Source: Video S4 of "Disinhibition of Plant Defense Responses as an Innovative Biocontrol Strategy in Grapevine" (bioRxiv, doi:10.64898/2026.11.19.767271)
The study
The authors test sodium butyrate (NaBut, a histone deacetylase inhibitor), alone or with the yeast-extract defence inducer Belvine, for protecting grapevine against pathogens, including the downy mildew oomycete Plasmopara viticola.

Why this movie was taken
It is part of a test for direct effects of the treatments on the pathogen, without the plant. Sporangia released zoospores in water for 1-2 h, then NaBut was added to 5 mM final. Two minutes later, 20 µL was loaded into a Malassez counting chamber and filmed at low magnification with a microscope camera. Bright lines are the chamber grid; no fluorescent marker is described. Zoospores entering grid squares per minute were counted. Companion videos show water, other NaBut doses and Belvine. Methods give 1 min recordings; this file has 119 frames, with frame interval and scale not stated.

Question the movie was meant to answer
Does 5 mM NaBut directly affect the motility of P. viticola zoospores?

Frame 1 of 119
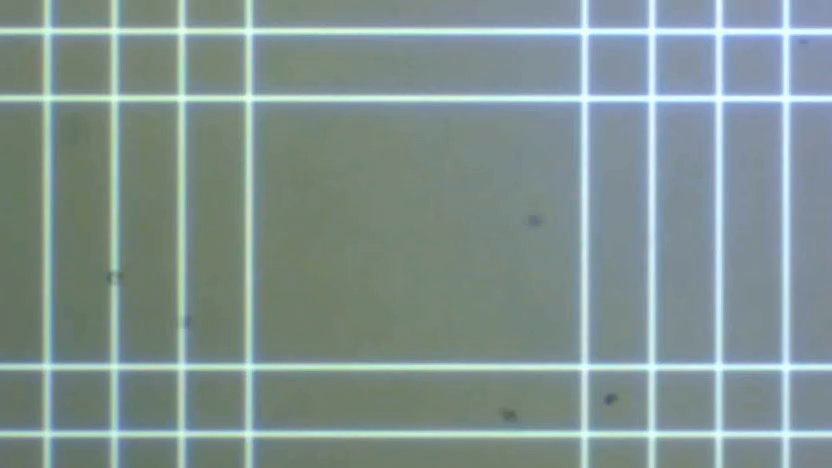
The bodies in this chamber are probably zoospores of *Plasmopara viticola*, the wall-less swimming cells that sporangia release into water. From other work, each carries two flagella: a forward tinsel flagellum whose stiff hairs reverse its thrust and pull the cell, and a smooth trailing one. The trailing one is traditionally called a rudder, but in *Phytophthora parasitica* it beats during straight runs and lies still during turns, which the front flagellum drives (PMC9068220). Swimming runs on stored reserves and, on a wet leaf, carries the spore to a stoma, where it sheds or retracts its flagella, builds a wall as a cyst and germinates.

With no plant present, the experiment asks whether 5 mM NaBut acts on the swimmers themselves. Because exposure began only minutes ago, lost motility would more easily fit a fast effect, such as butyrate acidifying the cytoplasm, ionic stress or triggered encystment, than altered transcription through histone deacetylase inhibition. That is my reasoning, not something the frame shows.

About six small, dark bodies lie sparsely and singly, some crisp and others blurred, so they probably sit at different depths. If the grid is standard Malassez ruling, they are roughly 10 µm across, fitting zoospores or cysts, though debris is possible. Flagella are not resolved, and one frame cannot separate a swimmer from a stalled cell or a cyst; displacement in later frames must decide.

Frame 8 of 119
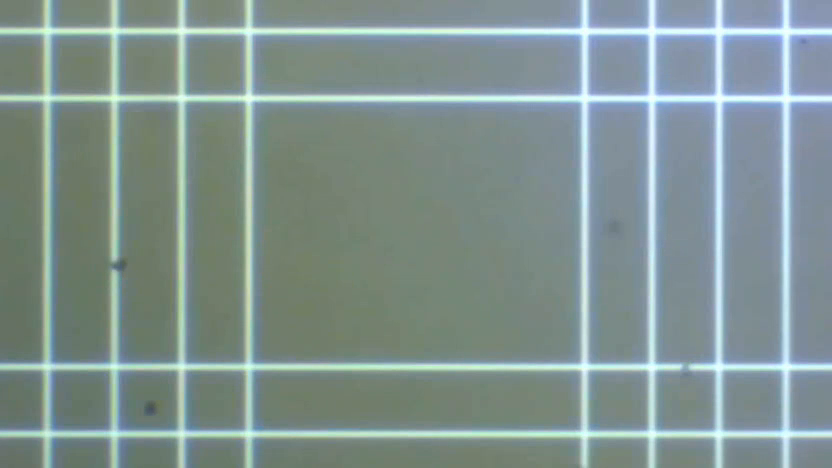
Several of these cells are swimming, so their flagella still work minutes into the treatment. Three bodies move steadily along nearly straight paths, about 60–70 µm net if the grid is standard Malassez, and one of them is leaving below. Their headings differ: one crosses the main square sideways while another descends toward the side opposite the rest. That argues against simple bulk flow, and Brownian motion would barely move a cell of 10 µm. The zoospores are thus probably pulling themselves with the front flagellum.

A fourth swimmer climbs just as fast at first, then drops to roughly a third of its neighbours' pace at a grid line and stops climbing, probably starting a turn. Another zoospore makes only a small excursion and reverses, which suggests circling, frequent turning or partial attachment. The speck near the upper corner stays fixed and is probably debris or a settled cyst.

All the steady swimmers lurch and slow together, so uneven frame timing explains this better than hesitation. If the frames span one minute, net speed is roughly 20 µm/s, slow beside *Phytophthora* zoospores (about 180 µm/s on straight runs in *P. parasitica*, PMC9068220). Slowing by butyrate is possible, but that needs the water control.

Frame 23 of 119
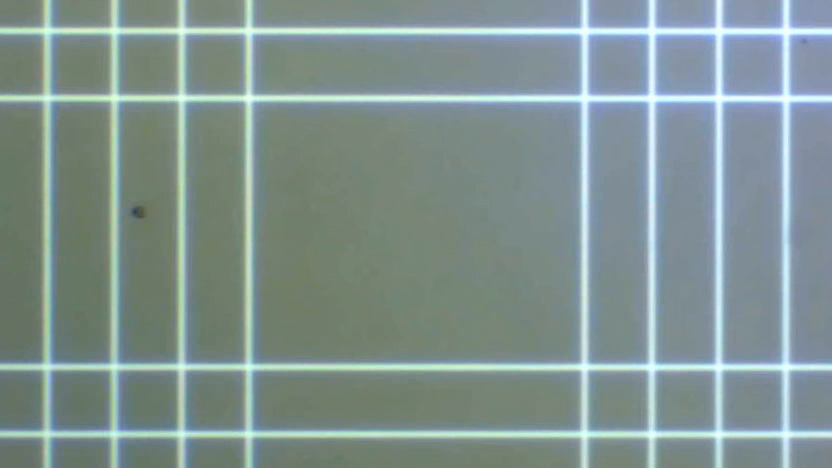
At least one zoospore is still actively steering under treatment. The crisp cell beside the narrow grid columns nudges sideways, swings back across the line, curves up and doubles forward again, always bending clockwise in this view. Its net shift is about 40 µm on standard Malassez ruling, along a path of roughly 100 µm. A current or Brownian jostling would not explain this loop, and if this is the cell that reversed earlier, the shift weakens the attachment idea. The two flagella probably pull off-axis, turning a helical swim into loops, or the chamber wall bends the path. In *P. viticola* exposed to the ionophore dinactin, spinning in tight circles came before arrest (PMC5114239), but this cell neither stops nor settles.

The swimmer that had slowed at the grid line completes its turn, from climbing to descending, and regains the earlier speed of 9–10 µm per frame. It and another leave below, diverging slightly, and a third fades as it heads sideways out, probably leaving focus. The field thus empties by exit, not arrest. I see no new arrivals, but with so few cells that says little about butyrate.

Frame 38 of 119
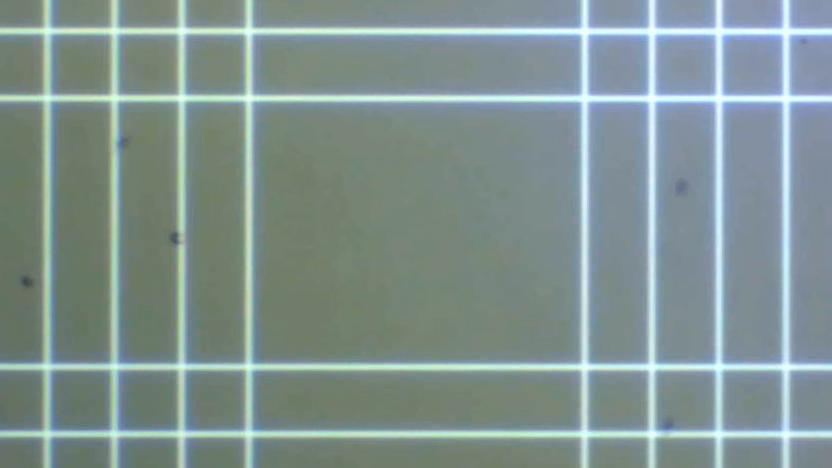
Fresh zoospores swim into the field, so motility persists in the population and the earlier emptying reflected traffic rather than loss of swimmers. Two enter beyond the narrow columns beside the turning cell, one rising diagonally and the other descending. Across the main square, one swimmer comes down as another climbs, and a fifth briefly clips the far edge. Opposed headings among near neighbours point to self-propulsion rather than flow. The longer tracks still give roughly 20 µm/s, under the same grid and one-minute assumptions.

The turning cell crosses a narrow column, slows sharply, then doubles back, while the others keep their pace, so this slowing is real. In untreated *Phytophthora parasitica*, each turn includes a brief drop in speed: the trailing flagellum stops while the front one keeps beating, switches to breaststroke-like strokes and rotates the cell (PMC9068220). Something similar probably happens here. It now bends both ways, so the clockwise bias noted earlier does not hold. It swims off afterwards, which argues against encystment so far. Normal turning or a mild NaBut effect remain indistinguishable without the water control.

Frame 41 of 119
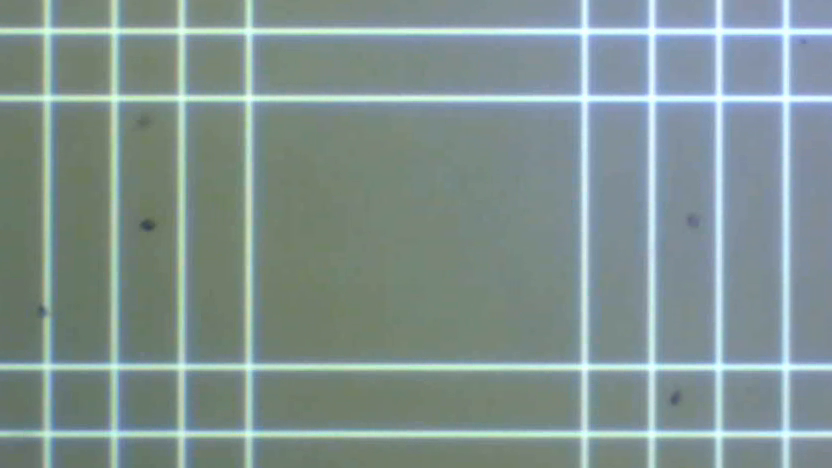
The zoospore that had slowed now resumes swimming, which supports a temporary turning phase rather than the start of encystment. At first it covers less than half the distance of its neighbours. It then matches them step for step, moving away from the line between the narrow columns and climbing slightly. Its flagella therefore still generate full thrust relative to the other cells; probably the front flagellum has regained its regular beat after reorienting, though flagella are not resolved.

The other four swimmers hold their courses, two rising and two descending, so self-propulsion still fits better than drift. All five end up 20–26 µm away on standard Malassez ruling. They share one long step, again pointing to uneven frame timing, so absolute speed over so few frames is unreliable. One riser blurs while the other sharpens, probably as they change depth. NaBut has not arrested any of these cells, but a uniform slowing would still be invisible without the water control.

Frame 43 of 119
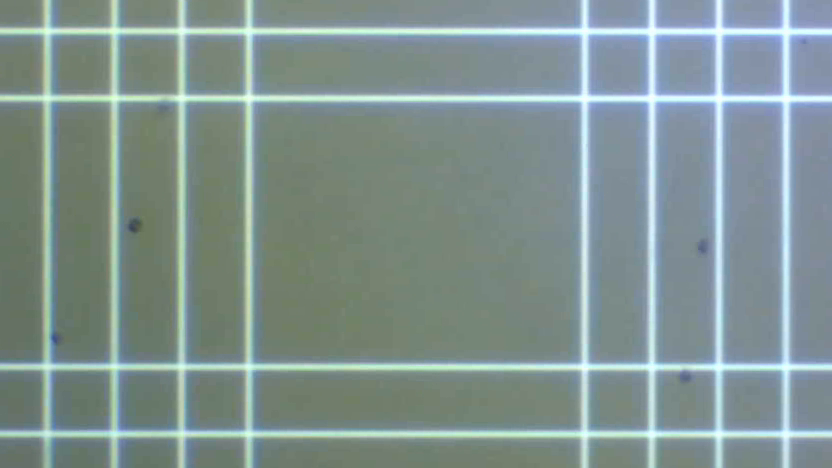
Four zoospores keep pulling themselves along under NaBut, two rising and two descending, while the cell that had resumed swimming slows again. The four each cover about 18–23 µm on standard Malassez ruling. That cell makes only about 10 µm, moving sideways toward a grid line and then barely advancing during a step in which the others still progress. All five share a long step and then a short one, so only this lag behind its neighbours is informative. It may be entering another turn or swimming partly in depth; encystment is possible but unsupported by one brief lag.

The riser below the main square changes from an elongated to a rounder outline without losing pace. Encystment would round a cell but also stop it, so this is probably a bean-shaped zoospore rolling on its helical path or shifting focus. None of the five is clearly arrested.

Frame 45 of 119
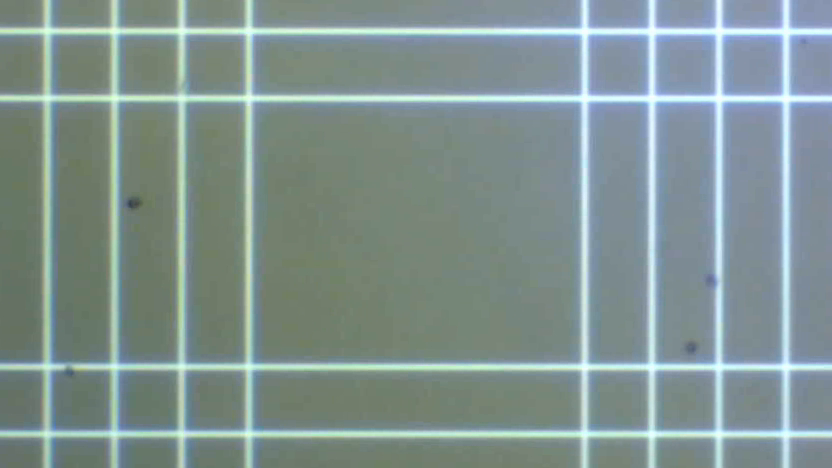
The lagging zoospore has turned and is swimming again, so its brief lag was probably another reorientation rather than encystment. It had been moving sideways toward a grid line; now it heads up alongside that line, roughly at a right angle to its earlier course. It covers about 16 µm on standard Malassez ruling, against 22–26 µm for the other four, so it has recovered most of its pace. A changed beat of the front flagellum while the trailing one pauses would fit, though contact with a chamber surface could also redirect it.

The best evidence for self-propulsion is in the narrow column across the main square, where a riser and a descender close on each other from about 100 to 50 µm apart. No shared current would readily do that. On the opposite side, one riser is nearly lost among the grid lines, probably out of focus, while another cell descends. Still, none has been arrested; NaBut's effect on speed remains unresolved.

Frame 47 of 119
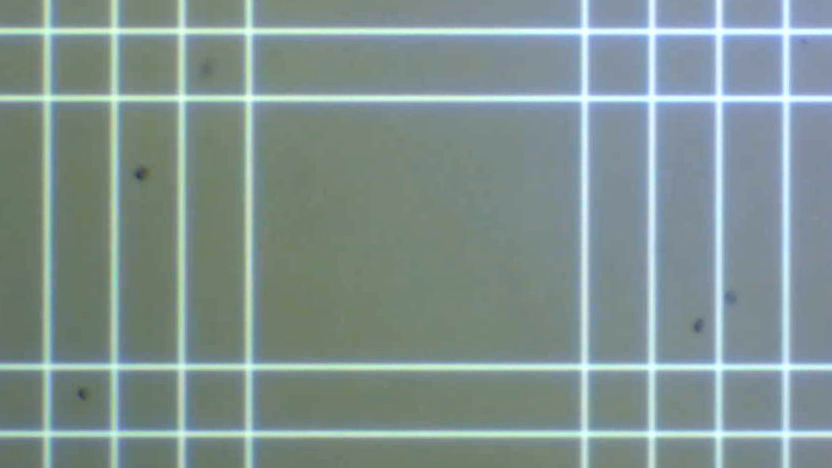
The formerly lagging zoospore has regained full propulsion. It barely shifts at first, then covers about 20 µm on standard Malassez ruling, the longest single step of the five, and climbs nearly parallel to the grid line. That supports a completed turn rather than the onset of encystment. The other four also share a short step followed by a long one, so absolute speeds remain unreliable, but each still covers about 17–22 µm overall.

Across the main square, the riser and descender close from about 50 to 30 µm apart, now on opposite sides of a grid line. They are probably just passing: the descender veers outward, and neither slows relative to the others. *Phytophthora* zoospores can aggregate, but one approach is no evidence of it here.

The riser, which had looked rounder, is elongated again while swimming, so a bean-shaped cell rolling fits better than rounding into a cyst, though focus may contribute. None of the five swimmers is arrested under NaBut.

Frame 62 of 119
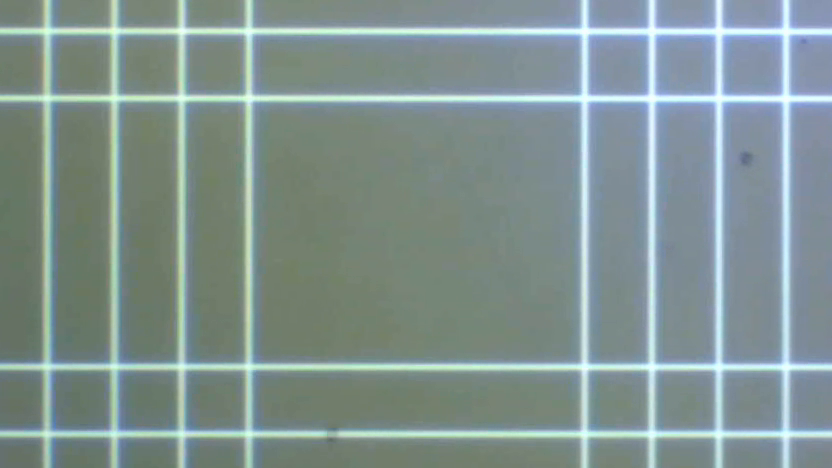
The zoospores keep cruising under NaBut, and the field thins again because they swim out, not because they stop. The riser and descender pass about 24 µm apart on standard Malassez ruling and separate without stopping, so the encounter led to neither aggregation nor attachment. The riser crosses the grid line, bends gently outward, then slightly back, looking rounder but still progressing. That again argues against encystment and fits rolling or a focus change.

The zoospore that twice lagged is now the fastest tracked: it covers about 145 µm in 11 frames before leaving, while the passing pair manage roughly 95 and 110 µm over the same frames. Its earlier slowing was therefore reversible, probably a turning phase, not progressive flagellar failure. Part of the difference may come from swimming in depth, which shortens apparent paths.

A faint zoospore appears beneath the main square, either a newcomer or one returning. Motility clearly persists, but a modest slowing shared by all cells remains possible.

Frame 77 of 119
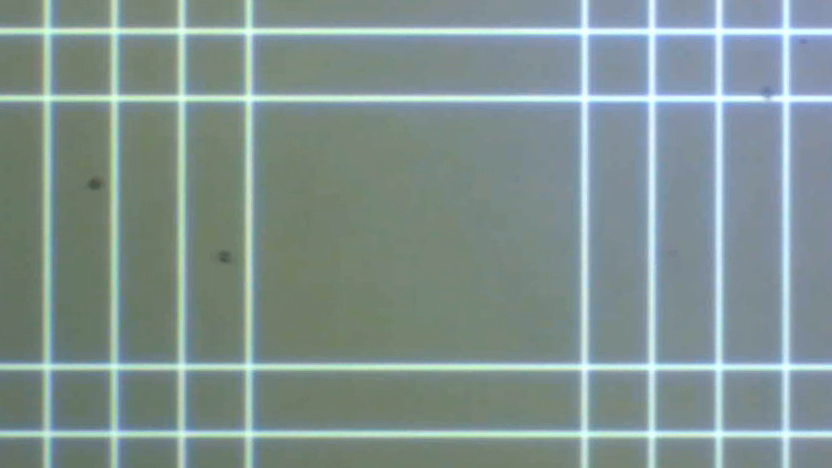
The zoospores still swim at full pace under NaBut, while one goes through another slow turn. The faint cell beneath the main square comes into focus and proves to be a vigorous swimmer. It rises across the square's corner, then bends steadily sideways, covering about 160 µm on standard Malassez ruling. At nearly 11 µm per frame it is slower than the fast cell that left earlier (about 13) but at or above most others, so thrust shows no sign of failing with longer exposure. Another zoospore enters from outside on a converging course, so immigration continues too.

The riser on the opposite side slows near a grid crossing: it nets only about 6 µm over frames 69–75, while the other swimmer covers about 60 µm. It then doubles back sideways and speeds up. Glare from the lines blurs its exact path, but the reversal is clear. This second case suggests that slow turns are part of normal steering, probably a brief change in front-flagellum beating, rather than one damaged cell; an NaBut effect on turning frequency still needs the water control.

One very faint, out-of-focus body in the same columns shifts only a few micrometres. It is a non-swimmer, perhaps a cyst or debris, and shows that any current at its depth is slow.

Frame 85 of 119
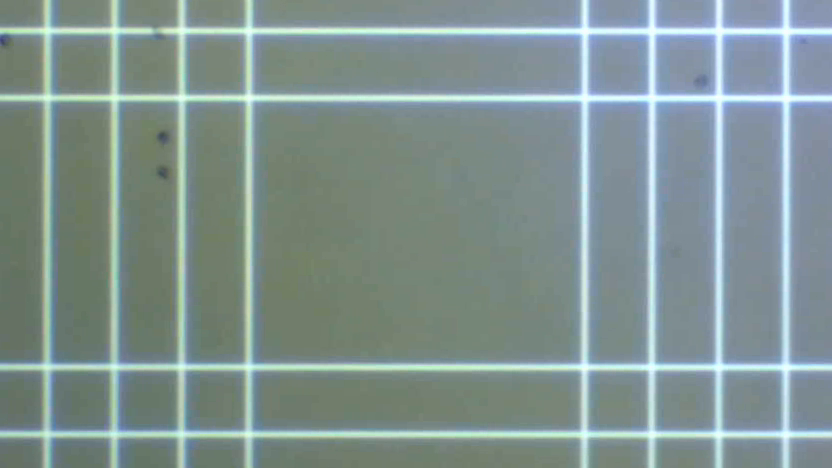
Two zoospores drop well below their neighbours' pace, but the population keeps swimming under NaBut. The cell that entered on the converging course first moves about as fast as the earlier vigorous swimmer, then curves upward and slows. Late in the interval it covers only about 11 µm on standard Malassez ruling, against roughly 35 µm for that swimmer, so frame timing cannot explain the lag. The riser that had doubled back continues sideways, then also slows, with under 10 µm net. Both are probably reorienting again or swimming partly in depth; early encystment is possible, but neither has clearly stopped.

The vigorous swimmer closes on the slowed cell from about 110 to 25 µm. They do not touch, and converging courses explain this without attraction, though *Phytophthora* zoospores can aggregate.

A newcomer descends toward the pair at close to the swimmer's pace, and another cell appears at the field's edge. The slowing is therefore individual, not a sudden shared loss of thrust.

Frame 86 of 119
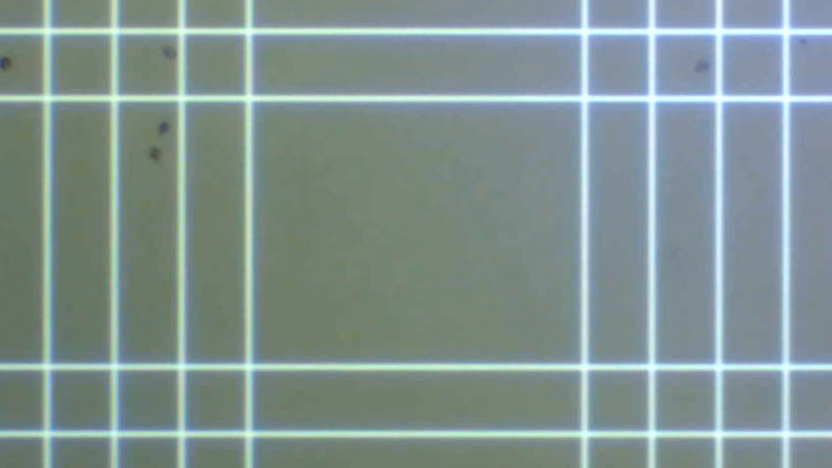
The zoospores keep swimming, and one of the two slowed cells is regaining thrust. The riser across the main square, which had gained under 10 µm net sideways in the late part of the previous interval, now climbs about 11 µm in a single step on standard Malassez ruling. It has therefore probably finished another reorientation and not begun to encyst.

The other slowed cell still lags, rising only about 7 µm while its pursuer, the newcomer and the cell at the field's edge each cover about 15–17 µm. It may still be turning or swimming partly in depth; it has not stopped.

The pursuer bends slightly outward as the gap shrinks from about 27 to 20 µm. It also looks blurrier, so the two may pass at different depths. With no contact, crossing courses remain a simpler explanation than aggregation. The newcomer and edge cell descend while the other three rise, which still argues against bulk flow. NaBut has caused no visible arrest.

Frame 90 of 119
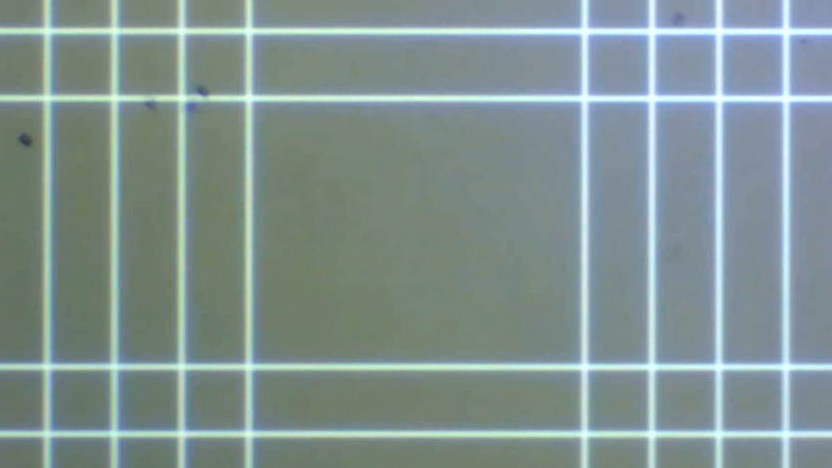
The zoospore that lagged most is steering again under NaBut. It swings from climbing to moving sideways, crosses the nearby grid line and covers about 25 µm net on standard Malassez ruling, against 37–40 µm for three neighbours. It has therefore regained roughly two-thirds of their pace, which fits a prolonged reorientation better than the onset of encystment, although some of its motion may be in depth, since it fades as it turns.

The pursuer does not follow that turn. It keeps climbing nearly straight, and the gap between them widens from about 20 to 30 µm, so the approach was probably just crossing paths, not attraction. The descending newcomer now comes within about 15 µm of the turning cell, sharpening as the other blurs, so the two probably lie at different depths.

The edge cell descends fastest, about 59 µm, as the riser across the main square climbs outward. Thrust varies between individuals, with no general arrest.

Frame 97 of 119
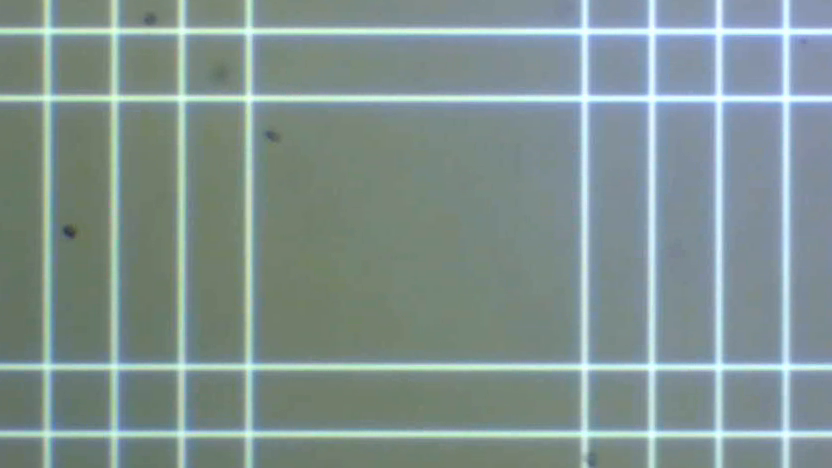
The slowest zoospore gets through its turn and swims off, so its long lag now looks like reorientation, not encystment. At first it barely moves, covering about a third of its neighbours' distance or less. It then bends from sideways to climbing and regains roughly two-thirds of their pace, about 33 µm net on standard Malassez ruling. It also blurs steadily, so it is probably leaving the focal plane and part of its motion is hidden in depth.

The descending zoospore passes it with about 12 µm between them in projection, then curves into the main square without slowing. Neither attraction nor adhesion is evident.

The former pursuer climbs about 63 µm, the descender covers about 62 µm and the edge cell descends about 75 µm, at the earlier per-frame rates. The riser across the main square leaves as another cell enters from the opposite side. The flagella thus show no progressive failure under NaBut, though a constant slowing would need the water control.

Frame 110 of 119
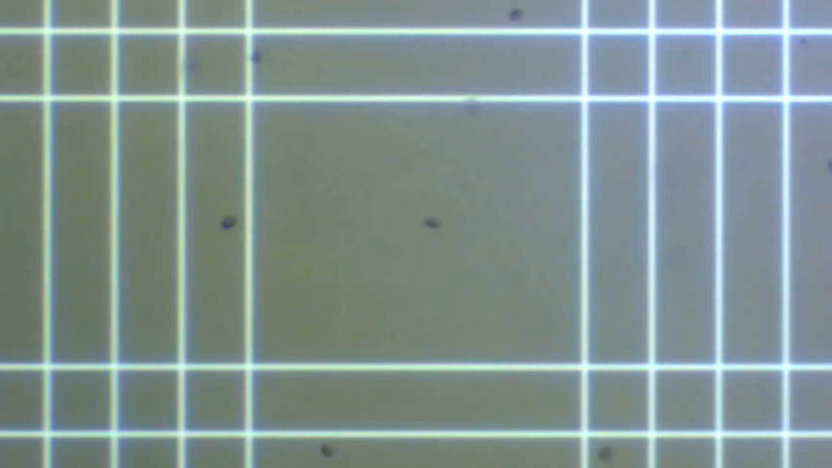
One zoospore now stays nearly in place while its neighbours swim, the longest stall so far under NaBut. The cell that had just entered at the lower margin, below the narrow columns across the main square, wobbles within roughly 15 µm on standard Malassez ruling. Over the same frames the descender inside the square covers about 135 µm on a nearly straight path. The stalled cell's wobble probably exceeds Brownian motion, so tight circling, tethering to the glass or swimming in depth are likelier than complete arrest. Early encystment is possible, but no wall or flagellar loss is resolvable. Another zoospore has just entered under the main square itself, about 200 µm away, and climbs.

The former edge cell shows a complete turn: it slows to about half the descender's step, swings from descending to sideways, then climbs slightly at full pace. This fits a brief change in front-flagellum beating. The former pursuer turns back at the field's edge and swims in again, and another zoospore loops at the opposite margin. The blurred slow cell probably doubles back, though the returning pursuer overlaps it.

Other newcomers enter, one descending at a similar pace. NaBut has caused no general arrest, but a rise in stalling frequency needs the water control.

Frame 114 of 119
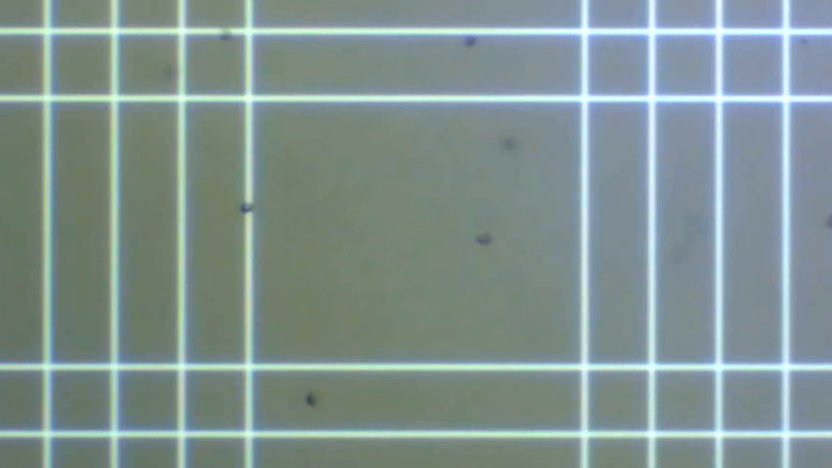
The longest stall under NaBut is left without a clear ending. The zoospore that had wobbled below the far narrow columns moves a few micrometres toward the field's edge, its last visible step about equal to its neighbours', and is gone by frame 112. It probably swam out, since a tethered cell or a cyst would have stayed, but leaving focus is also possible and I cannot show that it recovered full thrust. A different zoospore, the newcomer under the main square, climbs about 40 µm on standard Malassez ruling.

Five cells each cover about 40 µm despite different headings: this one climbs, another crosses the main square sideways and three descend, two of them veering opposite ways. That is again self-propulsion, at the earlier rate of about 10 µm per frame.

Two cells turn slowly meanwhile. The one beside the narrow columns swings from sideways to climbing, with about 20 µm net; the former pursuer nearly stalls, then heads back and regains full pace in the last step. These are probably reorientations, and NaBut causes no visible arrest among the cells still in view.

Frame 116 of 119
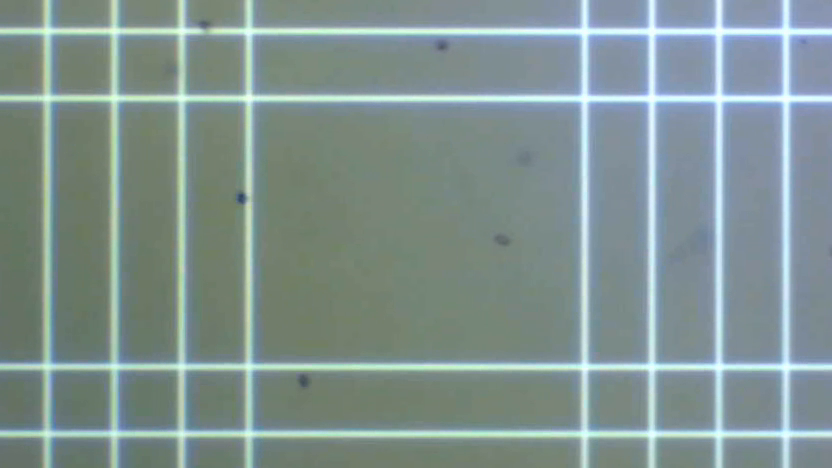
The zoospores keep pulling themselves along under NaBut, each holding its own heading. The newcomer below the main square continues to climb, about 15 µm on standard Malassez ruling. The long-stalled zoospore has not reappeared, so its fate stays open. Another cell swims sideways across its neighbours (about 21 µm), while a descending cell fades as it moves, probably leaving focus. The faster cells share a long step followed by a short one, again a sign of uneven frame timing rather than a collective loss of thrust.

Two cells lag. The zoospore beside the narrow columns edges up across the grid line by only about 8 µm, roughly half its neighbours' pace, yet it keeps climbing after its turn, which suggests recovery is incomplete. The faint cell beyond it shifts by barely 3 µm. It may be swimming in depth, turning or stalled; two steps cannot distinguish these from early encystment. The slowing remains individual, with no general arrest visible.

